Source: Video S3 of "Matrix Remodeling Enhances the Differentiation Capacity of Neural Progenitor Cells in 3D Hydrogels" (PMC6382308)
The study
The authors encapsulate neural progenitor cells from the adult mouse hippocampus (dentate gyrus) in engineered elastin-like protein gels that the cells can degrade, and test how remodeling of the gel affects stemness and differentiation.

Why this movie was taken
It is the untreated recording that goes with movies in which GABA or glutamate is added. Cells spent 1 week in maintenance medium in high degradability gels, then 2 weeks in neuronal differentiation medium. They were loaded with Fluo-4 AM, a dye that fluoresces more as intracellular calcium rises, and kept in physiological saline at about 22 °C with no neurotransmitter. Single confocal plane, about 2.5 µm thick, one image every 2 s; printed clock 00:00 to 07:54 min:sec. Single panel in false colour; the scale is not explained, but black/blue appears to be low signal and green to red higher. Scale bar 100 µm.

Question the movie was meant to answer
What does intracellular calcium do over time in these cells when no neurotransmitter is added?

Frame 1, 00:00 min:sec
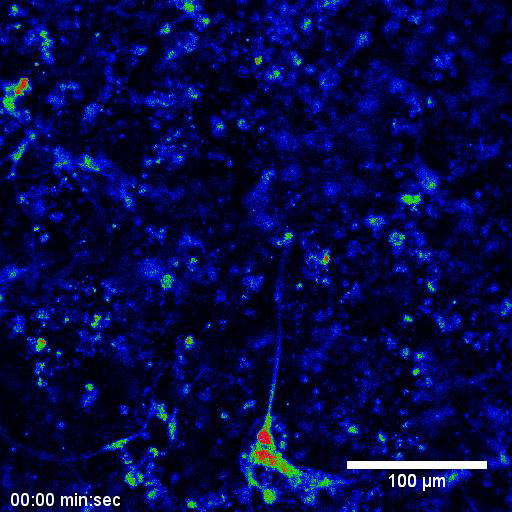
Progeny of adult hippocampal neural progenitors are living here in a gel they can digest, which lets them make room to spread and touch neighbours. After two weeks in differentiation medium the culture is probably a mix of neurons, glia and remaining progenitors, and Fluo-4 cannot tell these apart. Such cells normally hold cytosolic calcium near 100 nM by pumping it out of the cell or into the endoplasmic reticulum. Calcium rises when voltage-gated or receptor channels open, or when IP3 triggers store release. With no transmitter added, the recording asks whether the cells generate such rises on their own, through intrinsic excitability, store release or transmitter they release themselves.

At the start most cells give a low Fluo-4 signal, consistent with resting calcium. A small cluster stands out: its cell bodies are the strongest in the field, and one sends a thin, unbranched process more than 100 µm through the gel, a neuron-like shape, though radial-glia-like progenitors can also look this way. A few other cells have shorter processes, while many small round profiles may be cell bodies, cut processes or debris. Because Fluo-4 is not ratiometric, the cluster's high signal could mean raised calcium or simply more dye; only change over time can separate these.

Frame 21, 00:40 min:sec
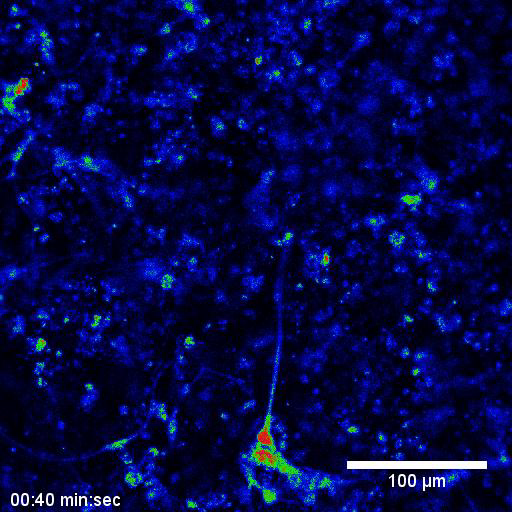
Calcium is not quite still in these 40 seconds: most cells stay flat, but one thin process shows a transient and the strong cluster's branches drift. About 60 µm from the top-range cell across the gel, a faint strand some 30 µm long starts with raised Fluo-4 at its wider end, its far end peaks near 00:22, and both then fall. A rise confined to a process and lasting over ten seconds fits local release from stores or slow entry better than a single action potential.

The cluster's long process gains signal along its middle stretch. The gain begins nearer the cell body and creeps outward, while the stout branch of the lower body loses its top-range signal. This could be a slow calcium rise moving along the process, but dye redistribution or a slight tilt of the process into the thin plane would look the same. The upper cell body keeps its high signal, so no brief transient is under way there; heavier dye loading, a thicker cell body or chronically raised calcium remain possible.

Influx and extrusion are probably in balance in most other cells. An image every 2 s could still miss the small, brief rise from a single action potential.

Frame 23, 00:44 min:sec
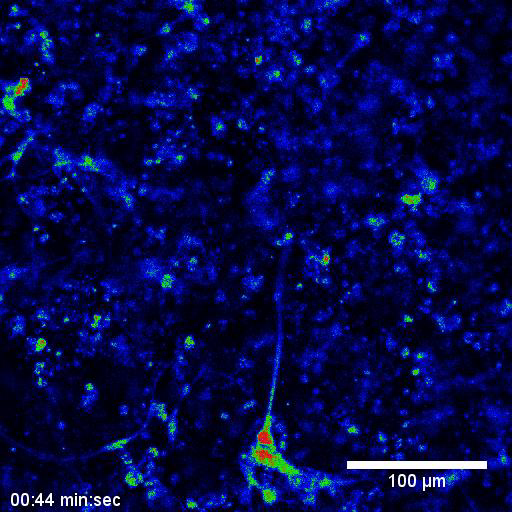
No cell shows a convincing transient in these 4 seconds. The upper cell body of the strong cluster keeps its high Fluo-4 signal. The middle of its long process is still gaining signal slowly, too little in 4 seconds to say whether calcium or focus is responsible. The lower body's strongest zone shrinks slightly and then recovers within two images, which fits flicker better than calcium release and clearance.

Scattered cells, including one of the stronger cells across the gel from the long process, read marginally higher at the end. The whole field brightens by about 4% in that last image, cells and empty gel alike, so this is more likely a change in illumination or detection than calcium rising in unconnected cells. A real transient in one of them should keep climbing or stay raised over the next images, because store release or a burst of spikes usually lifts cytosolic calcium for seconds.

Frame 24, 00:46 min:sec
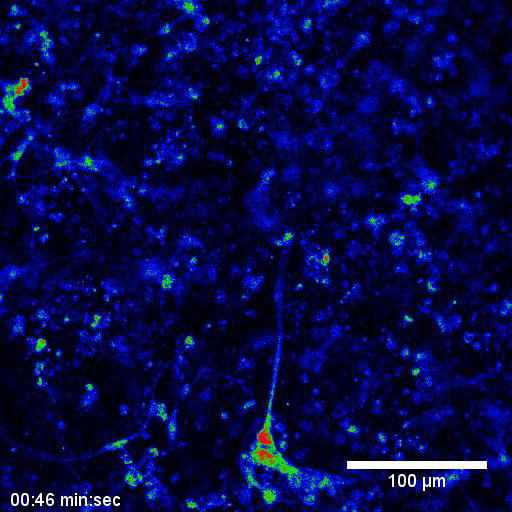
The possible transient flagged two seconds ago has not developed, and no cell shows a clear calcium change. The stronger cell across the gel from the long process loses its few highest-signal spots instead of climbing, as does a small bright body further away. Fluo-4 releases calcium in well under a second, so the dye could follow a real fall. But the whole field dims by about 3% in the same image, undoing the previous brightening, and a burst of spikes or IP3-driven store release would normally keep one cell's cytosol raised for longer than this. A shared imaging fluctuation is the simpler reading.

The strong cluster keeps its high signal. Two seconds are too short to follow the slow gain along its long process, and its neighbours show no spreading rise. A dim neighbouring cell looks slightly different in outline, with its signal concentrated in a smaller spot; at this size that is probably noise or a tiny focus shift, not a local calcium release.

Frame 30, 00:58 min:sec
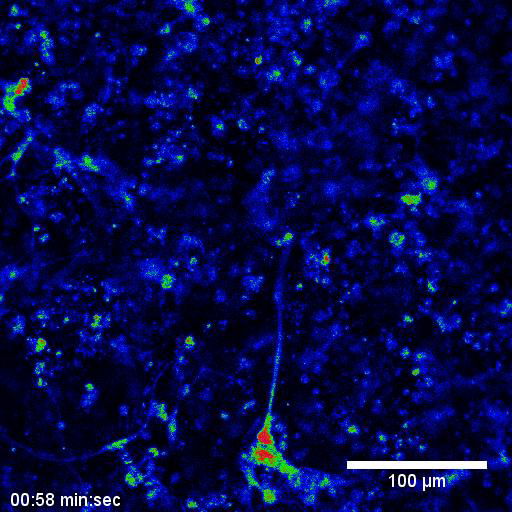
A local calcium rise appears near the strong cluster during these 12 seconds. Just beyond the tapering end of the lower body's stout branch, nearly 80 µm from that cell body, a small faint profile more than doubles its Fluo-4 signal within a few seconds, peaks near 00:50 and stays raised at 00:58. The fast onset and sustained level fit calcium entry or store release in a process or small cell body. A bright structure moving into the plane is possible, but less likely while its surroundings stay put. The cluster's cell bodies do not respond, so any link to the branch is a guess.

The middle of the long process goes on gaining signal slowly, with the gain now further from the cell body than at the start. The stronger cell across the gel again gains a few higher-signal spots without building on them, and the field as a whole is slightly brighter in the last image, so that is probably not calcium.

One rounded cell near it carries its signal as a patchy ring around a weaker centre. Fluo-4 normally fills both cytosol and nucleus, so this cell may hold some dye in organelles around the nucleus, where it would report cytosolic calcium poorly; the ring is only a few pixels wide.

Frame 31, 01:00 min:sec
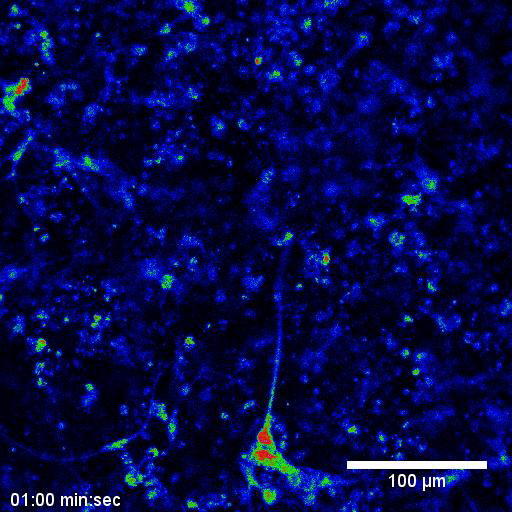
One thin process may be starting a calcium transient. The wider end of the 30 µm strand near the top-range cell, raised in the first half minute and then at rest, now gains more Fluo-4 signal than any other structure in the field. If this is real it should stay raised or spread along the strand in the next images.

Elsewhere a few dim profiles beyond the tip of the long process gain some higher-signal spots while others nearby lose about as many. Those opposite changes fit independent noise better than shared activity, because a calcium wave through gap junctions or a synchronous burst would raise neighbours together or in sequence. The strong cluster keeps its high Fluo-4 signal.

At about 22 °C, calcium pumps and exchangers work more slowly than at body temperature, so a sizeable transient should linger and be easier to catch at one image every 2 s. The same cooling can also alter spontaneous activity, so its rate here may not represent the cells at 37 °C.

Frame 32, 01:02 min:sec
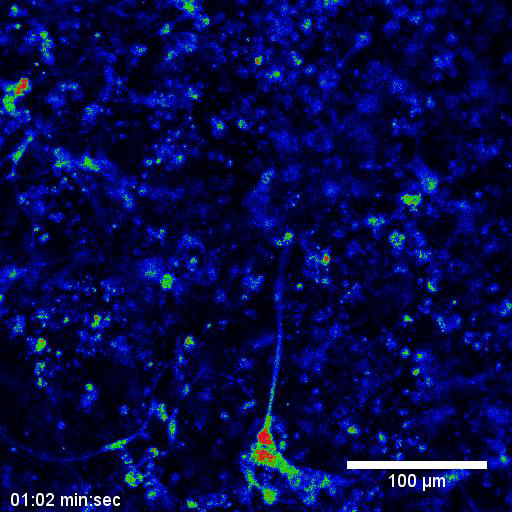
The suspected transient is real: the wider end of the strand near the top-range cell reaches about 70% above its resting Fluo-4 level, and the rise now extends along the strand toward its far end. Calcium spreading over micrometres in seconds is far too slow for an action potential and fits regenerative release from stores, each stretch triggering the next. Its owner could be a glial cell, a progenitor or a young neuron; Fluo-4 cannot say. In other work, astrocyte processes make such local events even without synaptic activity (PMC8533159), and differentiating neural stem cells oscillate spontaneously (PMC8534573).

The strong cluster's cell bodies stay out of this event. In the opposite part of the gel, the top-range cell, the spindle-shaped cell below it and the elongated pair beside that hold their level, so strong, steady signal isn't unique to the cluster.

Many dim profiles and thin strands also look clearer, including one rounded cell. The whole field, empty gel included, has been about 4% brighter for the last few images, so this wider gain is probably illumination or detection and not a shared calcium rise.

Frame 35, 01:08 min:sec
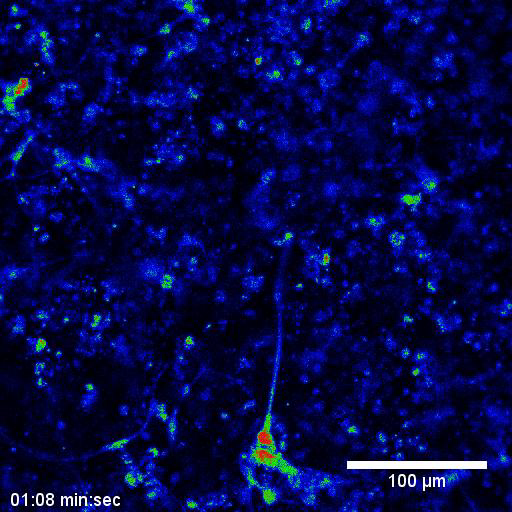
The calcium rise reaches the far end of the strand near the top-range cell at about 01:04, 2–4 s after the wider end, and the wider end is already falling. Crossing 30 µm in that time means roughly 7–15 µm/s, a pace suited to store release spreading inside a process and then cleared by pumps. Neighbouring cell bodies do not follow, so the signal probably stays within one cell or one contact.

The rounded cell flagged at 01:02 gains no support: it becomes patchier by 01:08, as do several other small bodies. The whole field dims by several percent at that moment, undoing the earlier brightening, so these losses fit a shared imaging change better than calcium clearance.

The middle of the cluster's long process has stopped gaining signal and now stays above its starting level, while the cell bodies of the cluster keep theirs. No fast rise runs along it. Its far end lies close to a small bright body, perhaps a contact, but that body shows no calcium response to suggest signalling between them.

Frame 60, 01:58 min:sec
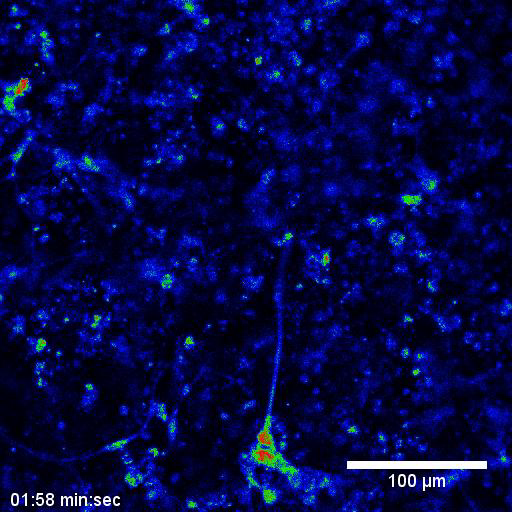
The strand near the top-range cell fires again: its wider end rises near 01:33 and its far end about 4 s later, and both relax within some ten seconds. The same order of spread some 34 s after the previous rise suggests one repeating trigger site, perhaps a store that must refill between releases. Other cells do not join in, so this is a local oscillator and not network activity. The small profile beyond the cluster's stout branch stays above its earlier level but is slowly declining.

The upper cell body of the strong cluster starts to lose Fluo-4 signal soon after 01:08, and by 01:58 its top-range zone has shrunk by nearly half. The lower body touching it and the top-range cell across the gel lose much less. No rise came before this, so it does not look like recovery from a transient; calcium settling in one cell, local focus or dye loss could each explain it.

Many other profiles fade by a few percent together, whether strong or weak, which fits slow bleaching or dye loss. The long process carries no fast rise.

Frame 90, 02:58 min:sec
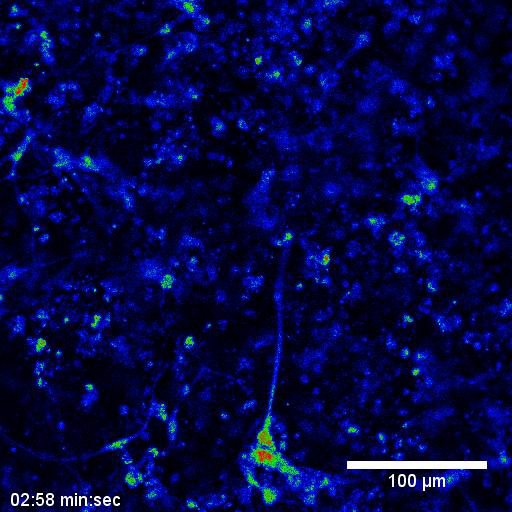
Two separate sites show calcium transients this minute. The strand near the top-range cell rises again near 02:21, some 48 s after its last event, and once more spreads from its wider end to its far end in about 2 s. Almost at the same time, from about 02:17, a stellate cell some 130 µm from the top-range cell shows a rise that passes from an outer process to the region around its cell body in about 4 s; its processes change strongly and the cell body only slightly. The two sites have no visible link and did not fire together before, so the coincidence is probably chance.

Rises that are larger in processes than in cell bodies fit a small cytoplasmic volume with its own stores or channels. They also explain why cell bodies look quiet.

The upper body of the strong cluster keeps falling and has lost most of its top-range zone by 02:58, while the lower body touching it barely changes. A fall limited to one body and the base of its process argues against uniform bleaching and leaves a local focus shift, local dye loss or calcium settling in that cell. The long process shows no fast rise.

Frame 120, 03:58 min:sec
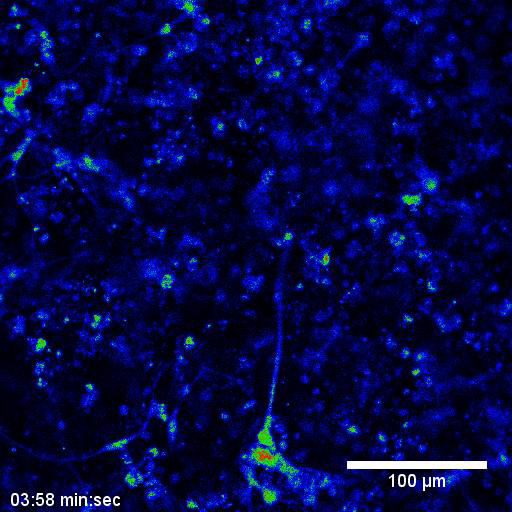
Another calcium transient runs along the strand near the top-range cell at about 03:03, about 42 s after the previous one and again from the wider end outward. Some 50–60 µm away, a process at the edge of the field rises within about 2 s of it, more than doubling its Fluo-4 signal at one point, and decays over tens of seconds. This near-coincidence could mean a shared trigger, such as a diffusing messenger or a contact outside the plane, but the edge process was silent during the strand's earlier events. After this the strand stays quiet for the rest of the minute, so its roughly 30–50 s rhythm has lapsed; an emptied store or a fading trigger are guesses.

The upper cell body of the strong cluster continues its slow fall, and its mixed top-range zone is almost gone by 03:58. The lower body touching it weakens only about as much as the field as a whole. Bleaching or dye loss can therefore account for the lower body but not for the upper one, where a local focus shift, local dye loss or calcium settling remains possible.

The long process carries no fast rise, and the cells around its tip show only flicker.

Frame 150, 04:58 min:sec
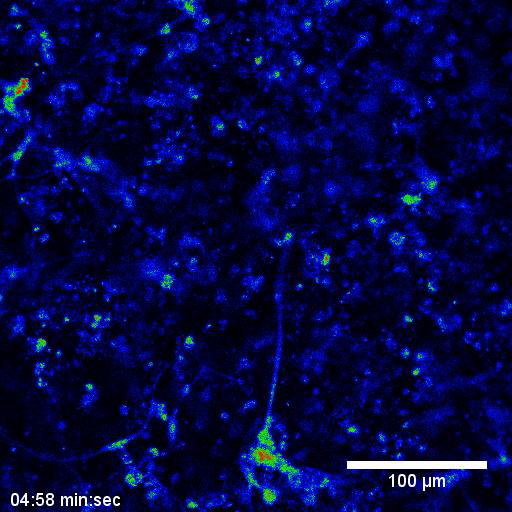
Calcium activity shrinks to one small site this minute. A short stretch of thin strand, about 100 µm from the long process, doubles its Fluo-4 signal near 04:06 and again near 04:54, each time for only a few seconds. Such brief, confined events could be calcium puffs from a local store or short openings of membrane channels; images 2 s apart cannot tell which. Nothing spreads from it, and the strand near the top-range cell, active in the first three minutes, is silent.

The upper cell body of the strong cluster does not recover. It still falls a little, more slowly than before, and looks patchier, while the lower body keeps most of its strongest zone. Across the gel the top-range cell holds most of its signal. Nearly all cells fade slightly together, which suggests slow bleaching or dye loss on top of the cluster's own change.

The small bright body near the tip of the long process flickers in and out of the top range without staying raised, and no fast rise appears in the process itself. Most cell bodies still seem to balance influx and extrusion.

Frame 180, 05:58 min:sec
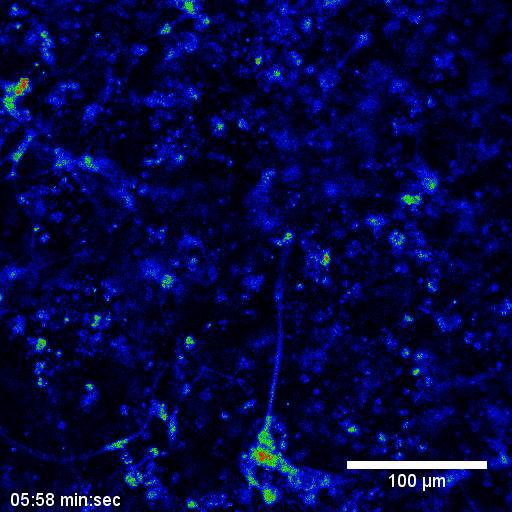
A calcium wave crosses a fine forked strand some 60 µm from the long process. It begins near 05:28 at the end by a small cell body, passes the fork and reaches the tip of another arm by about 05:35, brightening about 35 µm of strand in sequence at roughly 5 µm/s before fading within some 10–20 s. The ordered spread rules out a focus change as a simple explanation and is too slow for an action potential; store release triggering its neighbour along the process is the likeliest mechanism. The bright body at the wave's far end does not respond, so the wave probably stops inside one cell. A cell body at the edge of the field also starts a slow, modest rise near 05:45.

The slow fall in the strong cluster has levelled off. The upper body stays well below its starting Fluo-4 signal but is hardly lower than a minute ago, and the lower body keeps a compact top-range zone. A plateau fits a small focus shift or a lower calcium set point in the upper body better than continuous bleaching; the signal alone cannot separate these.

The long process of the cluster stays without a fast rise, and no shared response joins these separate events.

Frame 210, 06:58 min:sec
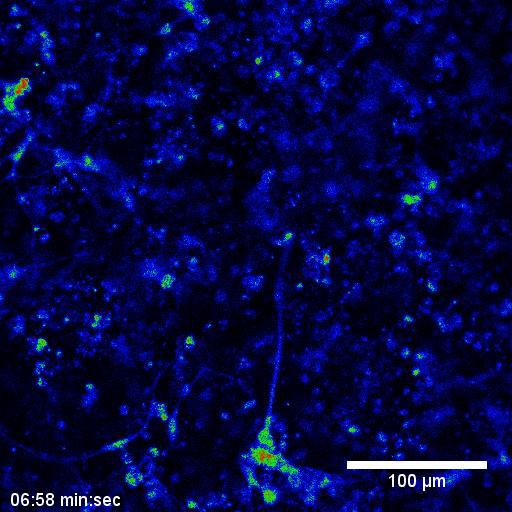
Several cells signal on their own this minute. A small cell far beyond the tip of the long process jumps to more than twice its resting Fluo-4 level at about 06:25 and then decays slowly, staying raised at 06:58. The rise enters a thin process of that cell and travels nearly 30 µm in about 9 s, some 3 µm/s. A rapid onset with a long tail fits store release followed by continued entry or slow clearance at 22 °C.

The stellate cell active near 02:20 becomes active again from about 06:36, with a larger rise between about 06:42 and 06:51. This larger one spreads in the opposite direction along its processes, so more than one part of the cell can start an event. The brief flashing site of the fifth minute fires once more at 06:36. The cell body at the edge of the field completes a slow rise of about 15% and is returning. The differing time courses and lack of common timing speak for independent cells.

The upper body of the strong cluster neither recovers nor falls further, which supports a plateau. The lower body stays within its flicker. The small bright body near the process tip keeps a few top-range spots throughout and is probably compact and dye-rich, perhaps an unhealthy cell. The long process shows no fast rise.

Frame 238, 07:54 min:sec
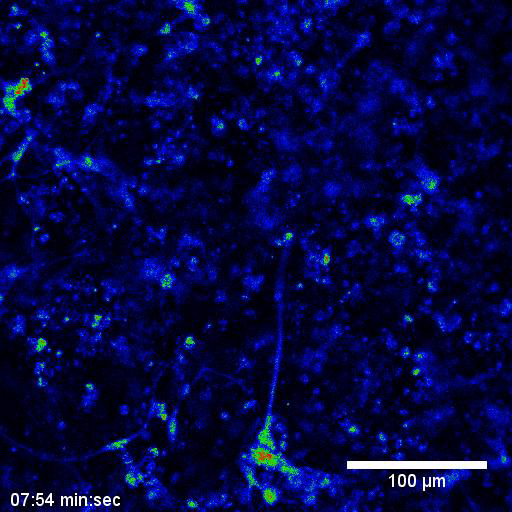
Spontaneous calcium events continue to the end of the recording. A faint strand between the long process and the far side of the field probably rises briefly near 07:15, and a small spot beyond the process tip about doubles its Fluo-4 signal near 07:30. The stellate cell then fires again: from about 07:33 the rise passes through its cell-body region into a process that was silent in its earlier events, about 40 µm in 12 s, and part of it is still raised at 07:54. A thin process joining the top-range cell to a neighbour also brightens from about 07:36, together with that cell's edge, and remains raised, so even a steady-looking, strong cell can have an active process.

The cluster's upper body stays on its plateau, and its long process shows no fast rise.

Over nearly eight minutes most cell bodies hold steady, but about a dozen small sites, covering around one percent of the field, show local rises and slow waves without added transmitter. They do not synchronise. This is a quiet but not silent baseline for the GABA and glutamate recordings. It shows that some cells can mobilise calcium; it does not test their transmitter receptors, and brief spikes or activity outside the thin plane could be missed.

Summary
Progeny of adult hippocampal progenitors, living in a gel they can digest, kept calcium broadly steady in most cell bodies for nearly eight minutes without added transmitter, but not everywhere. About a dozen small sites, mostly thin processes and covering around 1% of the field, showed clear local rises in Fluo-4. A 30 µm strand near the top-range cell was raised in the first half minute, then rose at about 01:00, 01:33, 02:21 and 03:03, each time spreading from the same end in 2–4 s, and then fell silent. A forked strand carried a wave of about 5 µm/s near 05:28–05:35. A small cell and its process rose at 06:25 with a slow decay, and a stellate cell was active near 02:17, from 06:36 to about 07:00 and from 07:33. These speeds suit store release spreading inside processes, not action potentials; the cell types are unknown.

The strong cluster changed slowly. The middle of its long process gained signal outward from the cell body during the first 50 s while a stout branch dimmed. Its upper cell body began to fall just after 01:08, lost about 40% on the display scale, and levelled off near 05:00. The lower body fell only with the field, which faded by about 10%, probably through bleaching or dye loss. Local focus, dye movement or calcium could explain the rest.

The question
Without added neurotransmitter, most cells stay near baseline, and a few make spontaneous, local calcium transients and slow waves. No event recruits the field, and neighbours do not synchronise; the near-coincidences at 02:20 and 03:03 did not repeat. The authors likewise report few spontaneous changes. In the two recordings with numbered cells, the same measure finds more active sites and two to four times the active area, so this is a low but real baseline. Brief dimming and brightening of the whole field around 00:44 and 00:58–01:06 includes empty gel and is not calcium.

The answer is partial: one field, one thin plane, an image every 2 s and an unexplained display scale. Brief spikes may be missed, Fluo-4 gives no absolute level, and this movie cannot show whether the cells respond to GABA or glutamate.

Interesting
1. The strand near the top-range cell repeats every 30–50 s, always in the same direction, then stops. It may be a local oscillator driven by store release and refilling. Confidence is high for the repeats, low for the mechanism. Blocking store refilling or IP3 receptors, and removing external calcium, would test it; staining afterward for GFAP, βIII-tubulin and Sox2 would name the cell. Astrocyte processes make local events without synaptic activity (PMC8533159), and differentiating neural stem cells oscillate spontaneously (PMC8534573).

2. The stellate cell's rises take different directions and reach a new process in the last event. Separate parts of one cell may each start a signal. Confidence is moderate, since only three episodes were seen; faster imaging in several planes would check it.

3. The long process fills outward at roughly 1 µm/s in the first minute, before the upper body beside it dims. A slow calcium rise, dye redistribution or tilt through the plane are all possible. Confidence is high for the change, low for a calcium cause. A ratiometric dye or a calcium-insensitive fill with z-stacks would decide.

